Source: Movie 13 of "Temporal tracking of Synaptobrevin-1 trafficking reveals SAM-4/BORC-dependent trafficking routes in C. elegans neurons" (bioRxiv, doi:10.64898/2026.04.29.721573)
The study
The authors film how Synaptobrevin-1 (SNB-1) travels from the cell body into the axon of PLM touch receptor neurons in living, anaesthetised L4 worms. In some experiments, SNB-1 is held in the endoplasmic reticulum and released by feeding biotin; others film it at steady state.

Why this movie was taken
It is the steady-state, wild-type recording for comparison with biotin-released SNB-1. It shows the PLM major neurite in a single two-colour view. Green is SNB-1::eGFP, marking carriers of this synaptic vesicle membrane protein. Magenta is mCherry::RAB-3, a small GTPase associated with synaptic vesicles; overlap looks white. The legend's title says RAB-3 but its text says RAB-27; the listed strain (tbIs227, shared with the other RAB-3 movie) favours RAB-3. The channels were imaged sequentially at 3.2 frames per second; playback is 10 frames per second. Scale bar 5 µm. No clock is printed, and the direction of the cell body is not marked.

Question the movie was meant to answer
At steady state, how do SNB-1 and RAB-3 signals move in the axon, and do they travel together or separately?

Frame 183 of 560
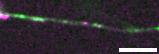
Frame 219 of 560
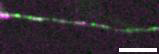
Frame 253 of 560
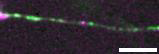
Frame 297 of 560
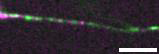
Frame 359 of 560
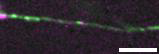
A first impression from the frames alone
RAB-3-rich carriers make long runs without matching SNB-1 signal. Seen: one RAB-3-rich carrier runs about 8 µm toward the clusters (frames 207-219) and moves on past the isolated punctum (RAB-3 signal ahead of it in frame 224). A second covers about 6 µm (about frames 325-340). Both cross SNB-1 spots that stay behind. Tracking came from the frame-by-frame notes, because the sheets show only some positions. Known: RAB-3 associates with synaptic vesicles and can also associate with dense-core vesicles, and earlier PLM work found only partial sharing of carriers. Inference: these may be a separate class, such as dense-core, recycling or degradative membrane returning toward the soma. Two runs in one axon cannot give a frequency.

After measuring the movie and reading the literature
RAB-3 carrier travels far without visible SNB-1
In one worm axon, one of the two named RAB-3 carriers ran about 12 µm, probably toward the cell body, with no detectable SNB-1, while the other gave an unclear result; the source paper already counts RAB-3 carriers that lack SNB-1 as common.

What cannot be tested comes first: no third marker is present, so the kind of membrane is unknown, and the files are compressed, sequentially captured video. The claim that two RAB-3 carriers run without SNB-1 is shown for 1 of 2.

The first run is solid and longer than described. In the straightened kymograph it is one unbroken line from the right edge at frame 206 to x=61 at frame 225, 12.5 µm at 2.1 µm/s. Away from resident SNB-1 spots, RAB-3 contrast is 31.9 and SNB-1 is 2.0±1.7, with nothing above 4.4 within 6 px on either side. Colour leakage alone would give about 2-4. Injected puncta slightly dimmer than the median SNB-1 track were always recovered, dim ones were not, so ordinary SNB-1 is excluded but a trace is not.

The second run is real but undecided. Its path shows SNB-1 at half the RAB-3 contrast, yet part of that comes from crossing a carrier that holds both proteins. Without the crossing the ratio is 0.34, only marginally above leakage (p=0.08). I had first read this as clear co-migration and withdraw that.

Run 1 then does something not noted. It passes the stationary RAB-3-rich punctum, reverses and returns by frame 231. The punctum brightens by the largest step in the movie, and a RAB-3 carrier leaves leftward at frame 239. That is one event. The punctum does not fall back fully on departure and is as bright again later, so a stop and restart by the same carrier is inference.

Movie 14 has one clear long run of the same kind, after SNB-1 release; Movie 11 has none as long. SNB-1 in Movie 14 moves mostly left to right, which supports a soma at left and makes these runs retrograde, again by inference.

The source paper already counts such carriers. Supplementary Figure 4B puts RAB-3 carriers not co-migrating with SNB-1 at about 57% at steady state and 89% after release, and Figure 3C shows a comparable line. Earlier work in these neurons reported ~39% shared carriers. A lysosomal identity is disfavoured because RAB-3 is nearly absent from CTNS-1 carriers there. In Movie 13, SNB-1-poor segments show no bias toward the soma, 9 of 31 leftward and 12 of 36 rightward.

This is an ordinary case of carrier heterogeneity that the authors have plotted.

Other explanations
The first reader's separate class (dense-core, recycling or degradative) needs a third marker and simultaneous raw-data acquisition; neither can be had from these files.
(1) SNB-1 present but dim, or unlabelled endogenous SNB-1: not excluded for run 1 below peak about 8, and suggested for run 2. About 35%; compatible with the lead.
(2) Dense-core vesicle: the paper says RAB-3 and RAB-27 associate with them; no marker; about 20%.
(3) Recycled synaptic vesicle returning: net retrograde flux is known in hippocampal neurons (PMC10657820), but such vesicles should carry SNB-1; about 15%.
(4) Degradative/lysosomal carrier: disfavoured, about 7%, because RAB-3 is almost excluded from CTNS-1 carriers in PLM (PMC11081264).
(5) Codec or sequential-capture artefact: rejected for run 1. Leakage adds green, and no offset within ±6 px reveals a hidden SNB-1 peak. A faint separate SNB-1 track runs ahead and diverges in frames 206-211; excluding those frames too leaves at most 4.4 (9 frames).
(6) Puncta brightening in turn: rejected by the continuous line.
Percentages for 1-4 overlap and are judgements.

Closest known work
PMC5716593 (opened, passages) is nearest: same neuron type and same pair of proteins; ~39% of mobile carriers hold both in wild type. Not seen there: an individual RAB-3-only carrier followed through a reversal.
PMC11081264 (opened, passages): heterogeneous PLM carriers; SNB-1 with RAB-3 imaged simultaneously, with RAB-3-only tracks drawn separately; RAB-3 almost absent from CTNS-1 carriers.
PMC10657820 (opened, passages): retrograde net flux of recycled vesicles in hippocampal axons; other cells.
PMC10959120, PMC12772503, PMC7478246: seen only as search results.
Left as new: only the single return visit of a RAB-3 carrier to a stationary RAB-3-rich site.

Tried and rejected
Run 2 as a clear co-mover (my first reading): withdrawn, since part of its green came from a crossing with a carrier holding both proteins. Whole-path averaging of run 1: misleading because of resident-spot crossings. Cross-channel centroid lag as a co-migration test: centroids did not separate cleanly. Automated segment search for directional bias: none in Movie 13; Movie 14 leftward segments are poorer (median ratio 0.26 versus 0.86) but several belong to one carrier; no false-positive rate was established.

